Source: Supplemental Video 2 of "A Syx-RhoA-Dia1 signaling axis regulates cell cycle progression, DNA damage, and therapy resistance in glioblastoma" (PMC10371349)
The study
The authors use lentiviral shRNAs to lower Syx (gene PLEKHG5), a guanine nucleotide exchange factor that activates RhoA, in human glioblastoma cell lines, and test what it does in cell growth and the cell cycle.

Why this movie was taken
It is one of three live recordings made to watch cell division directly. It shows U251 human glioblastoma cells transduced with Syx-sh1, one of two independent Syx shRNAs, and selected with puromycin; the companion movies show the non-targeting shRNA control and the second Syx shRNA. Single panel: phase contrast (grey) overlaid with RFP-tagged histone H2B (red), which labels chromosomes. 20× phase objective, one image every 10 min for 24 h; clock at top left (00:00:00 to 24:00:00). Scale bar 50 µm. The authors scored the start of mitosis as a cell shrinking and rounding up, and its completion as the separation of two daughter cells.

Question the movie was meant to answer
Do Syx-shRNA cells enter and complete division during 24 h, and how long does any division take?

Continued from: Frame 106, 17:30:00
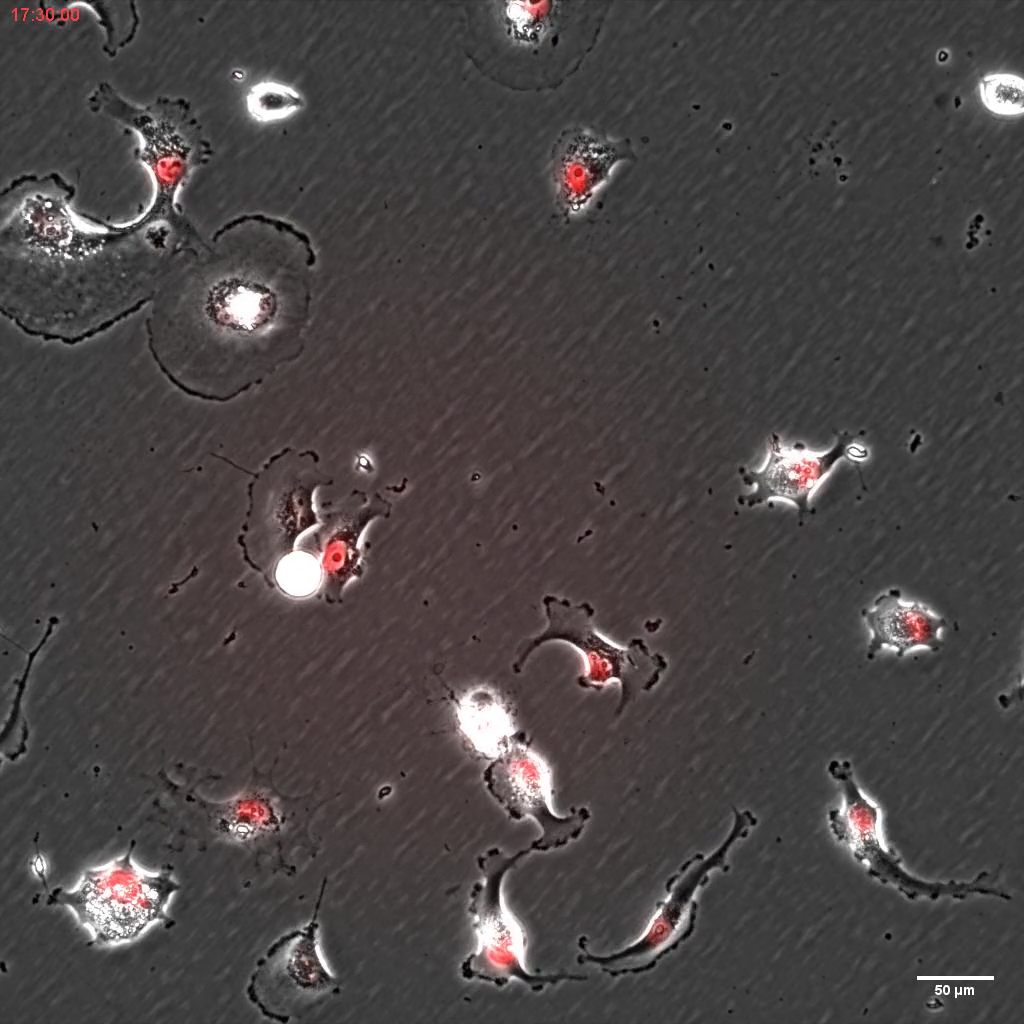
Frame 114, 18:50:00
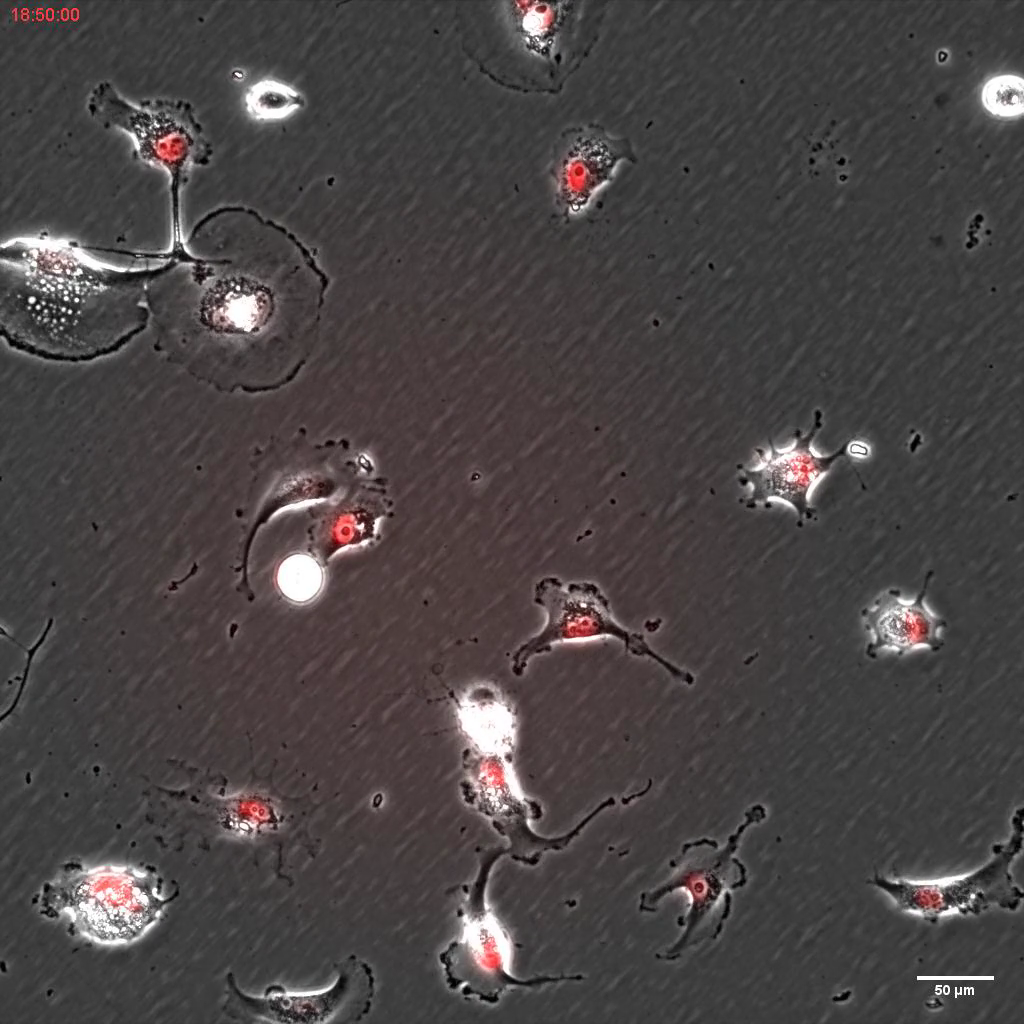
No Syx-shRNA cell visibly enters or completes mitosis here; instead, cells keep reversing their polarity and detaching their rears. The upper lower-central daughter first extends its right-hand fan, then from about 18:20 thins it to a stalk and broadens its lamella away from its sibling. This fits one Rac-driven front outcompeting another.

The lower-right cell withdraws its upper end by 17:40, stays compact until about 18:10, then moves its nucleus toward its former tail, which becomes a fan by 18:50. Its H2B stays nucleus-sized, so this was not mitotic rounding.

At upper left, one cell's lower body narrows to a straight tether by 18:10, while its left neighbour forms a smooth, bright rear, probably under actomyosin tension. The nearby disc's notches fill in, weakening my suggestion of emerging polarity.

The cell at the upper right edge, which has grown brighter and more compact over several hours, loses its last angular margin and is a smooth phase-bright body by 18:50. Such gradual rounding is unlike the rounding within about 30 minutes of the two dividing cells, so failing adhesion is likelier than mitotic entry.

The old sphere barely moves as its neighbour pulls upward, so that neighbour no longer carries it. The ragged cell remains rounded after seven hours, making ordinary mitosis unlikely.

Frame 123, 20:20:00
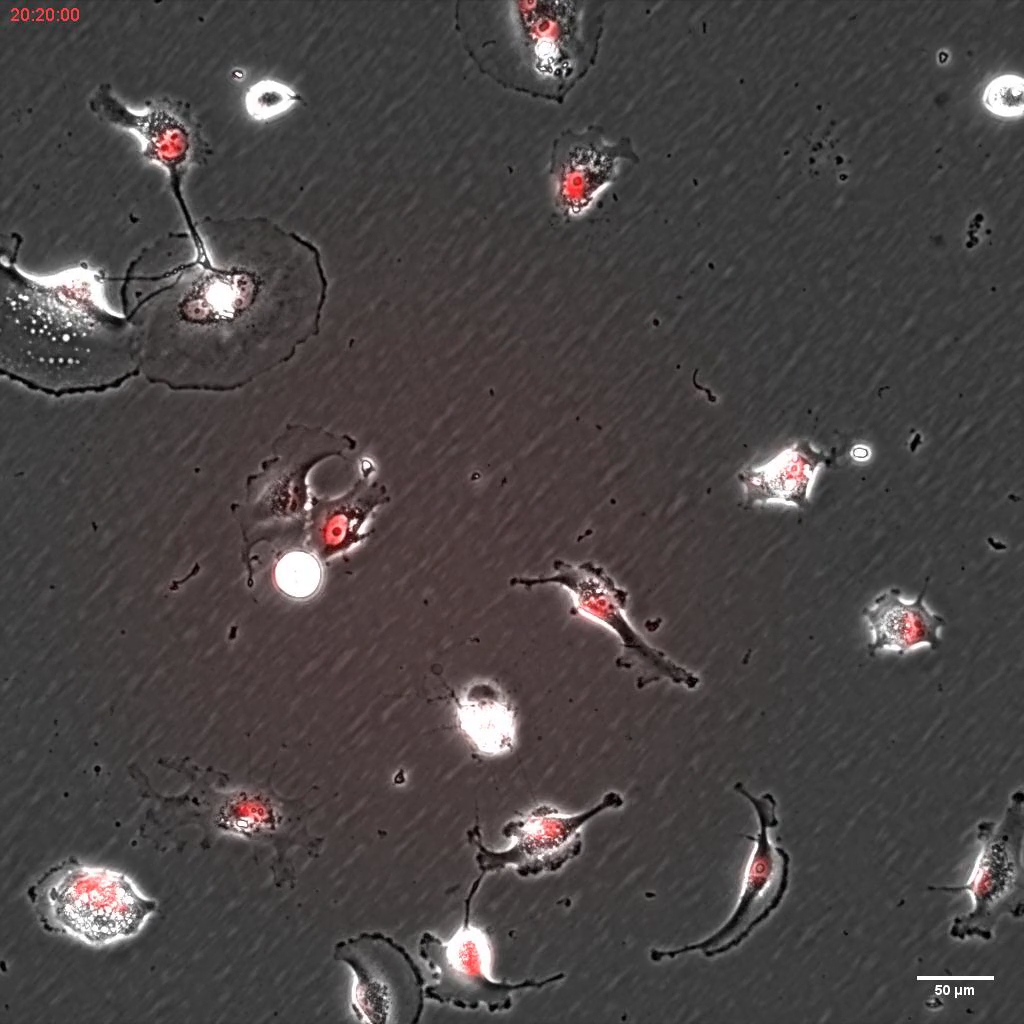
The upper-left disc cell now shows clearly that it is binucleate: as its centre flattens, the two faint H2B patches visible since about 07:30 resolve by 20:20 into two oval nuclei, each with H2B-poor holes that are probably nucleoli, flanking the bright sphere within one lamellar outline. Because two patches appeared as the cell re-spread, this favours failed cytokinesis after its six-hour rounding. Checkpoint slippage more typically leaves a single, often lobed, nucleus. Cytokinesis needs RhoA, and HeLa cells lacking Ect2 mostly fail it (PMC3763371), so weak RhoA activation is a possible cause, but the two completed divisions show no uniform block and the long rounding needs another explanation. A nucleus bridged beneath the sphere, or binucleation before rounding, remains possible.

No new mitosis is visible. The lower of the lower-central siblings peels away from the ragged cell by about 19:40; that cell stays rounded and undivided. The fork-shaped cell at lower right merges its protrusions into one crescent lamella by 19:20–19:40, then lengthens. The upper lower-central sibling withdraws its left arm, then regrows one by 20:20 while its tail ruffles, so its polarity stays labile. The old sphere remains round past twenty hours.

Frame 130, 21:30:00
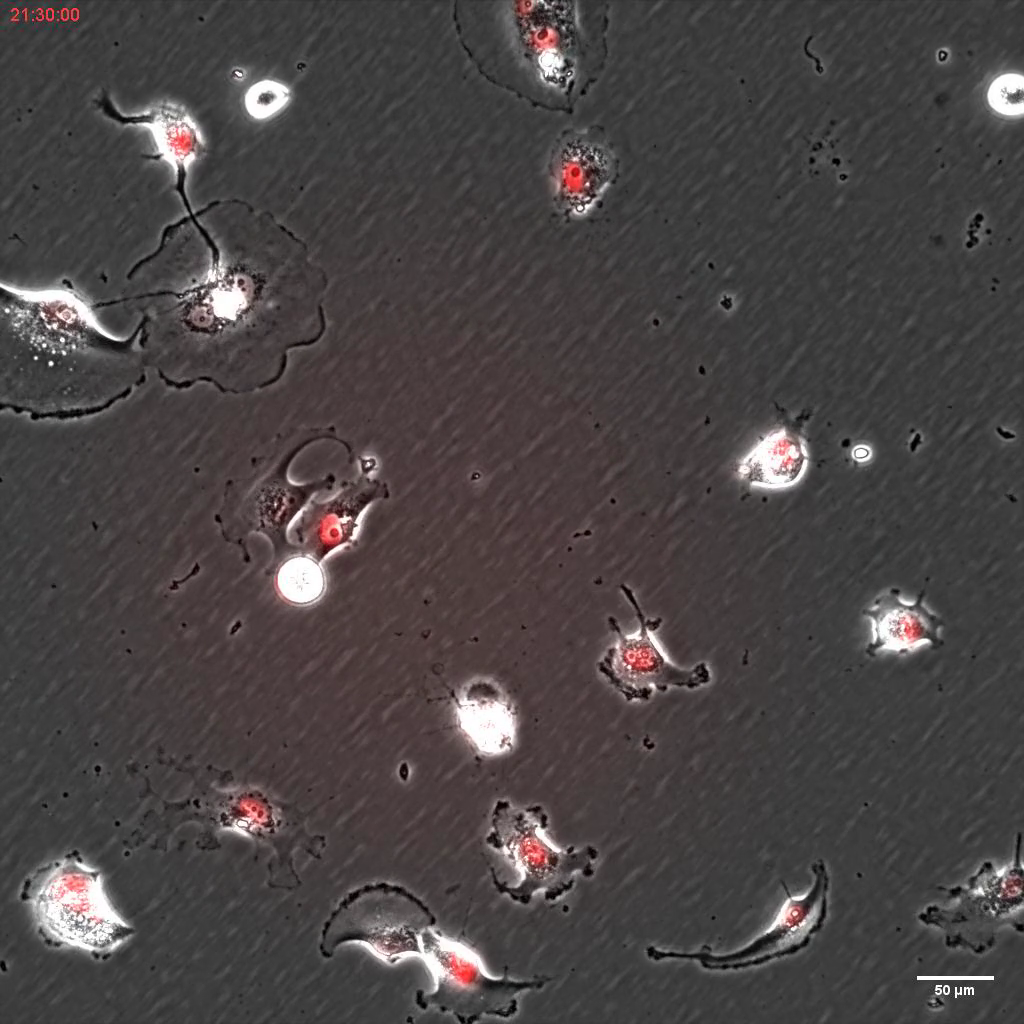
No Syx-shRNA cell visibly enters or completes mitosis here, and the daughters of the lower central division keep rebuilding their polarity. The upper sibling turns its tail into a front: ruffles spread along the tail from about 20:40, the nucleus follows by 21:10, and the former front thins to narrow trailing arms. This fits Rac-driven protrusion with actomyosin pulling the body forward. Its nucleus keeps H2B-poor holes, consistent with interphase. The lower sibling loses its right arm and its link to the cell below by about 21:10, then ruffles on several sides without one dominant front.

The lower-right crescent recoils its upper arm between 20:40 and 21:00, showing continued rapid adhesion release. The cell near the right edge rounds into a pear shape, but its H2B stays nucleus-sized and patterned, arguing against mitosis.

The upper-left disc still shows two nuclei around its sphere, strengthening the binucleate reading, while its margin becomes scalloped. The old sphere remains rounded. The ragged cell also does, but its outline and phase-dark bleb have become motionless since its neighbour peeled away; with all ruffling stopped, it has probably died.

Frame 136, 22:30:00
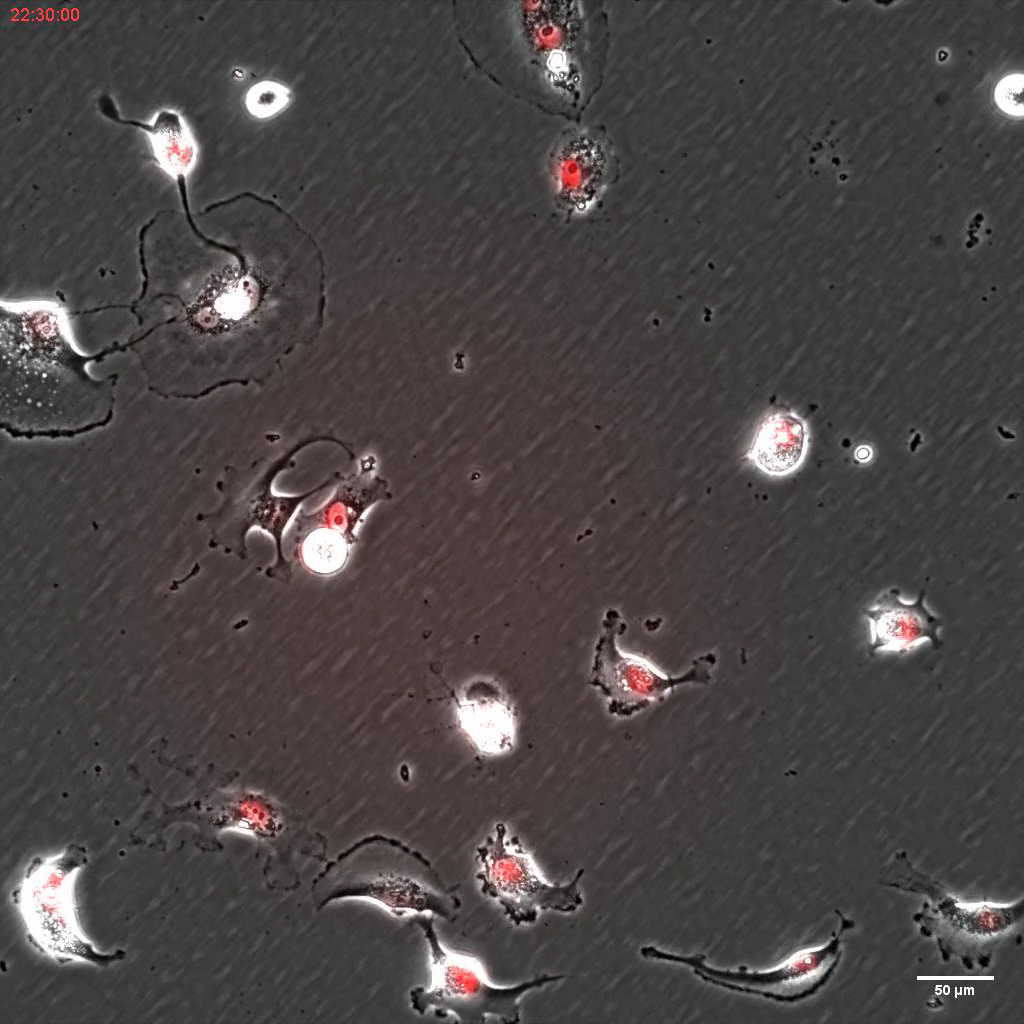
No Syx-shRNA cell visibly enters or completes mitosis in this hour; the main activity is cells settling into single front–rear axes. The lower-left cell curves from a compact body into a deep crescent by about 22:00–22:10, its smooth concave rear and trailing tip fitting actomyosin tension between lateral adhesions. Both lower-central siblings also simplify: the upper one loses its thin arm by 21:40 and gains a smooth, bright upper edge, while the lower one straightens its right side and keeps one arm. Below them, the touching pair's contact narrows to a stalk by about 22:00, probably under opposing traction.

The pear-shaped cell near the right edge becomes a smooth oval by 22:30, but H2B remains broad and patchy, so it is only a weak mitotic candidate.

The disc cell keeps its two nuclei while its scalloped margin smooths, so that scalloping was not lasting polarization. The old sphere, still undivided after 22 hours, shifts back against its neighbour's nucleus, and the ragged cell is unchanged.

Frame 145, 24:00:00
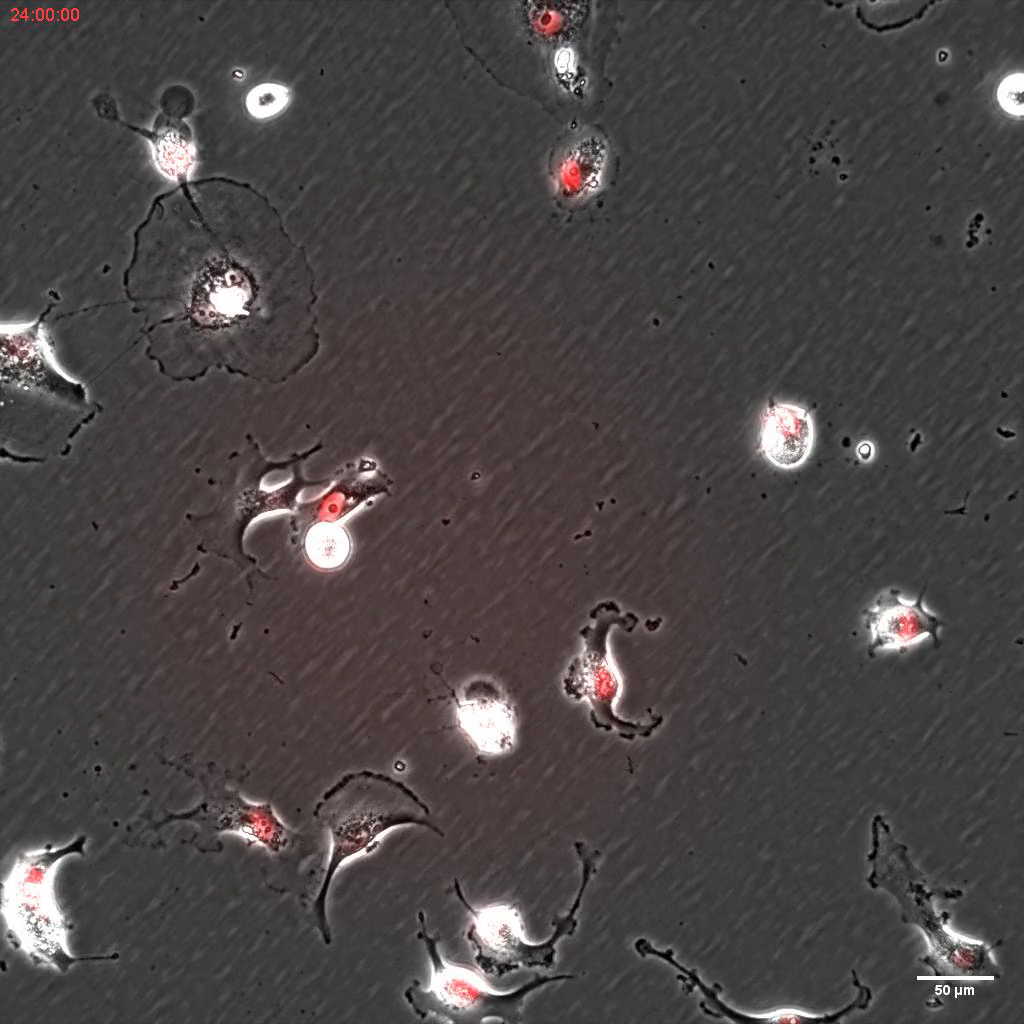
No Syx-shRNA cell visibly enters or completes mitosis in the final 90 minutes, and one cell appears to die. The tethered upper-left cell, already compact with a phase-dark cap, abruptly loses much of its phase brightness between 22:40 and 22:50. A round dark bleb has budded from the cap by 23:10 and swells to roughly 20 µm across by 24:00, while the cell body and its arm stop moving. Lost contrast, a swelling bleb and stillness fit membrane failure and lytic death, though no permeability marker confirms it.

The lower of the lower-central siblings pulls in its body from about 23:00 and is phase-bright by 24:00, but it keeps a long arm and separated only about 12.5 hours ago, so contraction during migration is likelier than mitosis. Its sibling forms a smooth concave rear. The stalked pair below breaks by about 23:30; the crescent partner then advances its fan with a long tail trailing. The right-edge oval keeps broad, patchy H2B, so mitosis looks unlikely there. The old sphere and ragged cell remain undivided.

Over 24 hours, two cells clearly divided, one within 60–70 minutes, and the disc cell probably failed cytokinesis. Syx depletion, whose extent isn't shown here, therefore doesn't uniformly block mitosis; whether entry is rarer needs the control.

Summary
U251 cells carrying Syx-sh1 mostly stay in interphase and migrate. They alternate broad, probably Rac-driven lamellae with rapid rear contraction, and several separate and repolarize after contact. One upper-left cell rounds by 00:10, elongates from 06:00 and re-spreads at about 06:50 as a single cell. Two H2B patches show in it from about 07:30 and are clear nuclei by 20:20, so it probably failed cytokinesis. A lower-right cell rounds at about 09:00–09:10, changes to several lobes at 10:10, holds two H2B masses by 10:50, and its daughters stand clearly apart by 13:00. A lower-central cell rounds at 10:20–10:30, shows segregated H2B at 11:20 and has two separate bodies by 11:30. A thin strand then joins these daughters, they touch again, and they part for good by about 16:00. No further division is seen. Three other cells stay rounded and undivided: one for the full 24 hours, one from about 11:30, and one at the upper right edge that rounds gradually and is smooth by 18:50. Two cells probably die late. Ect2 activates RhoA for rounding and cytokinesis in HeLa cells (PMC3763371), so Ect2 or residual Syx probably supplies it here.

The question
Partly answered. Syx-sh1 cells can enter and complete division: two clearly did so, among roughly twenty cells. By the authors' criteria, the lower-central division took 60–70 minutes (10:20–11:30). In the control movie, two well-resolved divisions took about 60–80 minutes from rounding to two daughter nuclei, so this pace is ordinary. The lower-right division started at about 09:00, but its end is uncertain: two H2B masses are present by 10:50 and a gap by 13:00, so the strict score is just under four hours while cytokinesis probably ended much earlier. The disc cell's six-hour rounding gave no separate daughters. Division looks rarer than in control: distinct H2B objects rise from about 51 to 85 in the control field over 24 hours, against 16 to 18 here and 10 to 9 with Syx-sh2, where no division is seen. Each condition is one field, cells cross its edges, and the control is much denser, so this is not a measured rate. PLEKHG5 knockout in U251 cells lengthens doubling from 22.9 to 29.3 h (PMC7736842), in the same direction.

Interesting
1. The disc cell becomes visibly binucleate after prolonged rounding, but a top-edge cell has two nuclei from 00:00, so some binucleation precedes the recording. Syx loss might weaken RhoA activity at the furrow in some cells, or U251 may be binucleate at baseline. Confidence is moderate for failed cytokinesis, low for Syx as its cause. Count binucleate cells in control, both shRNAs and shRNA-resistant Syx rescue.

2. Contact-triggered repolarization, smooth concave rears and abrupt tail recoil persist, so Syx may be dispensable for rear contractility, or knockdown may be incomplete. I am confident of the behaviour, not of the cause. Track cells against control, with a RhoA biosensor and Syx blots.

3. Two cells probably die without dividing. The ragged cell rounds by 11:30, raises a phase-dark bleb from about 16:20 and is motionless from about 20:10. The tethered upper-left cell loses phase brightness at 22:40–22:50, then grows a large bleb and stops moving. With Syx-sh2, two cells likewise collapse and never divide. Syx loss may cost survival as well as division, or puromycin, transduction or light may harm sparse cells. Confidence is moderate for death, low for its cause. Test with annexin V, caspase and membrane-permeability dyes in density-matched control and rescue cells at lower light dose.

